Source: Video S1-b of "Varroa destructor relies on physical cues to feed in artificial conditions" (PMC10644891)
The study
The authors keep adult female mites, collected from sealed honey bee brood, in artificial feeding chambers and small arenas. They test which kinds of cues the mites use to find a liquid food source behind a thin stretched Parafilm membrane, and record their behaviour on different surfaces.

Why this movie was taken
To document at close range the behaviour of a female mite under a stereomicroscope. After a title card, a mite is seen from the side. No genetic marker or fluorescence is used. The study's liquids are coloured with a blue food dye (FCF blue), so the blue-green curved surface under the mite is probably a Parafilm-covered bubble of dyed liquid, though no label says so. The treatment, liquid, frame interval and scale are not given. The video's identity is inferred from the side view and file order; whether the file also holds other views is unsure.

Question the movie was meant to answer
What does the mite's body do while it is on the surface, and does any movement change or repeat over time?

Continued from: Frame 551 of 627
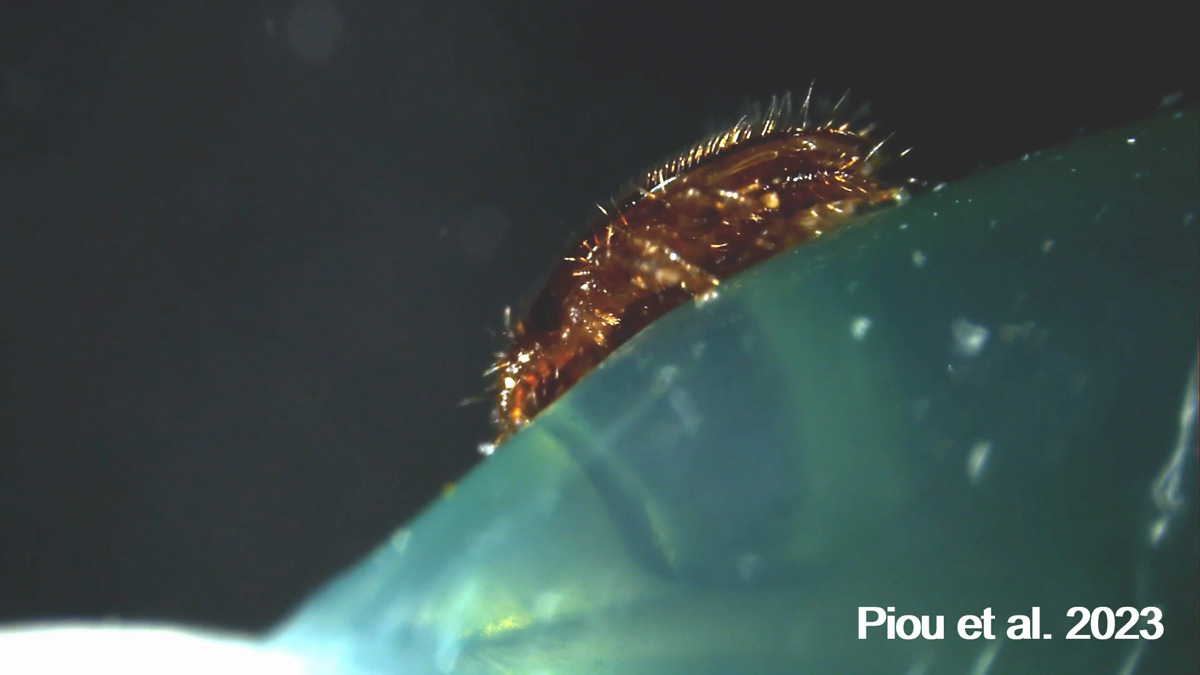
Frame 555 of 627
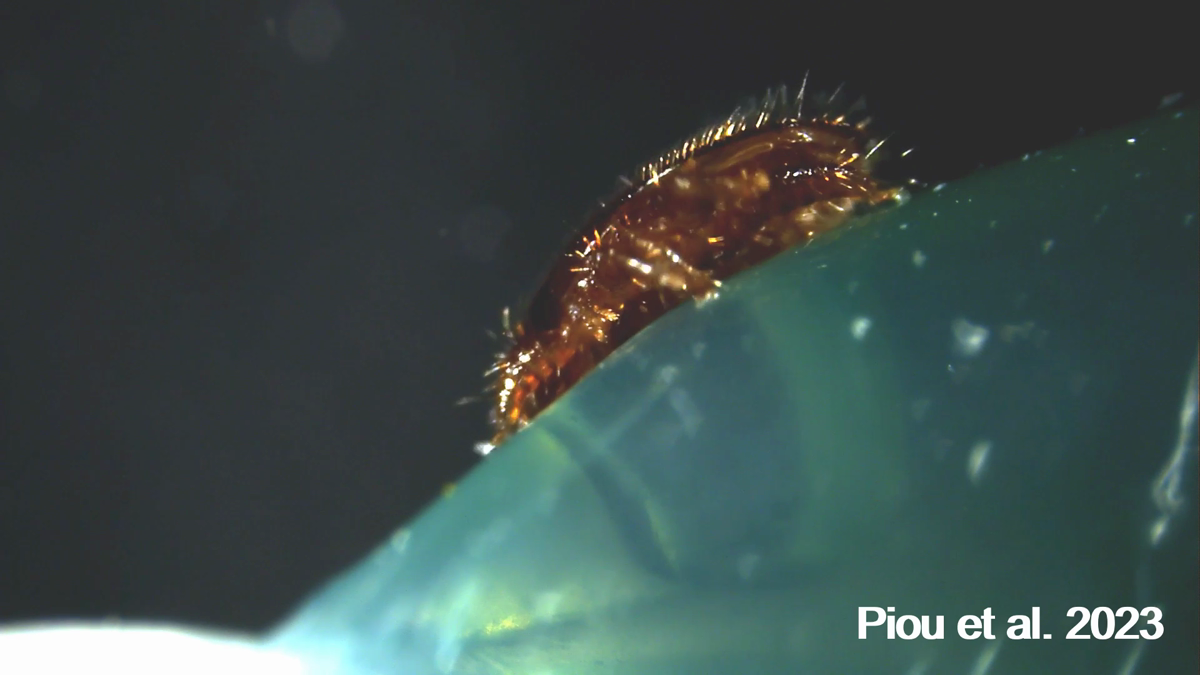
The mite makes another upward stroke, well before the time I predicted. Within two frames her upper rear flank jumps away from the membrane, and the whole crest of her shield rises and shifts forward, the largest lift above rest so far. The mid-body leg joints sink at the same time, bringing their long bristles down against the shield. Her mid-body foot blurs for a moment but returns to its contact, and the hind foot holds. The same opposed movement marked the earlier releases and rises, so the motor act has probably recurred: legs straighten over fixed feet and push the body up, perhaps helped by relaxing dorsoventral muscles and recoiling cuticle.

Her front end briefly draws back and its pale pad disappears from view; two frames later both are back near their former places, while shield and leg joints remain displaced. The front movement is therefore shorter than the body stroke, perhaps a quick re-grip.

This stroke comes only about 30 frames after the last, so my estimate of a roughly 68-frame cycle no longer holds. The movement keeps its form but not its timing. She was not lowered just beforehand, as near frame 455, and its link to feeding remains untested.

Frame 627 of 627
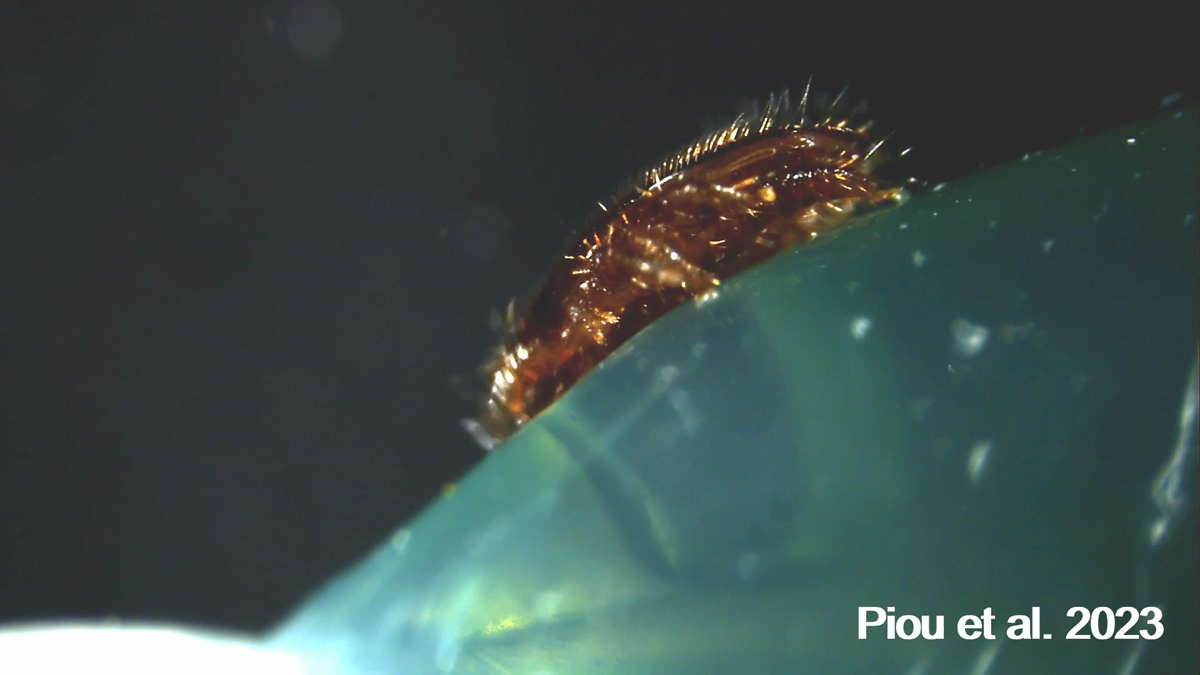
The mite recovers from the upward stroke within twelve frames, braces for about sixty more, then starts another front-leg swing as the movie ends. Her shield and upper rear flank settle back toward the membrane while the mid-body leg joints rise and a long bristle again projects past the shield, as after earlier upward strokes. Her legs probably return to their resting bend, with dorsoventral muscles possibly helping. The mid-body foot and hind foot stay planted, and no stroke occurs near frame 591.

Her front pad finally lifts forward and up, its leg bristles smearing, while the shield holds still. Similar lifts preceded the first drop and the rise near 455, so another stroke may follow, but the movie ends too soon to tell.

Overall, she repeats brief lowering and lifting of her body over anchored feet, often with front-leg movements, at uneven intervals. This could be the authors' "pulsating". With her belly hidden, the movie cannot show whether her body itself changes depth or her legs carry it down and up, and with hidden mouthparts and no visible dye in her body, feeding remains unproven.

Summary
The adult female mite braces on the membrane with gripping feet while her body is repeatedly lowered and lifted over them. Muscles that bend and straighten the legs could do this alone. Dorsoventral muscles squeezing the body, elastic cuticle and fluid pressure may take part, but her belly is hidden, so a change in body depth cannot be seen.

She appears by frame 163, plants a front leg by 243, then holds still. Her shield drops, most at the rear, near 301 and further near 317, stays down, and is released in one fast upward stroke near 323. A drop near 379 is held until the release near 387, and one near 509 until 523. Similar upward strokes near 455 and 555 start from rest, with no drop before them. In the upward strokes the shield lifts as the mid-body leg joints sink, and both then return at least part of the way. The largest drops are about a tenth of her height. Her front leg repeatedly lifts and resettles, and is swinging again at 627. She never walks away. The frame interval is unknown, so these times cannot be converted to seconds.

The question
The movie answers this partly. It shows clearly that her body makes brief strokes over largely fixed feet, and that they recur: drops near 301, 317, 379 and 509, and upward strokes near 323, 387, 455, 523 and 555. Each lowered posture ends in a release, after a hold of about 6 to 14 frames from the last drop.

It does not establish a regular rhythm. The upward strokes are about 64, 68, 68 and 31 frames apart, so the even spacing breaks at the last one, and the drops are about 16, 62 and 130 apart. The authors' ventral view also shows strokes at uneven intervals. These strokes probably are the authors' "pulsating", but that match is inferred. In other work mites pierce Parafilm to feed, and blue dye can be seen through the cuticle of fed mites (PMC10419257). Here the mouthparts are hidden and no dye is visible, which leaves feeding untested, and one mite on one surface cannot show what triggers the movement.

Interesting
1. The shield and mid-body leg joints move in opposite directions in the upward strokes (323, 387, 455, 523, 555). A leg straightening over a planted foot would do this, so the legs probably drive much of the movement. In the authors' ventral view, the shield edge and ventral plates shift together over fixed feet in at least one stroke, which agrees. I am fairly sure of the movement, less of the muscles. A side view that shows the ventral plates could test whether the body also changes depth.

2. The front leg often moves around strokes (299–301, 387, 453–455, 553), but also without one (359). It could be renewing grip, or sampling odour if it is a foreleg, which carries the main smell organ (PMC7349574). The coupling is moderately supported, its purpose a guess. Longer recordings could compare its timing with chance; blocking the foreleg organ could test sensing.

3. The front shifts forward during some drops (379, 509) and back in some releases (323, 523), while the sinking fades from rear to front. The shield may simply tilt and lean over the legs, or squeezing may move body fluid forward. Leaning is the simpler reading, held with low confidence. Filming gut movement and dye uptake through a transparent membrane could separate leaning, fluid displacement and feeding.

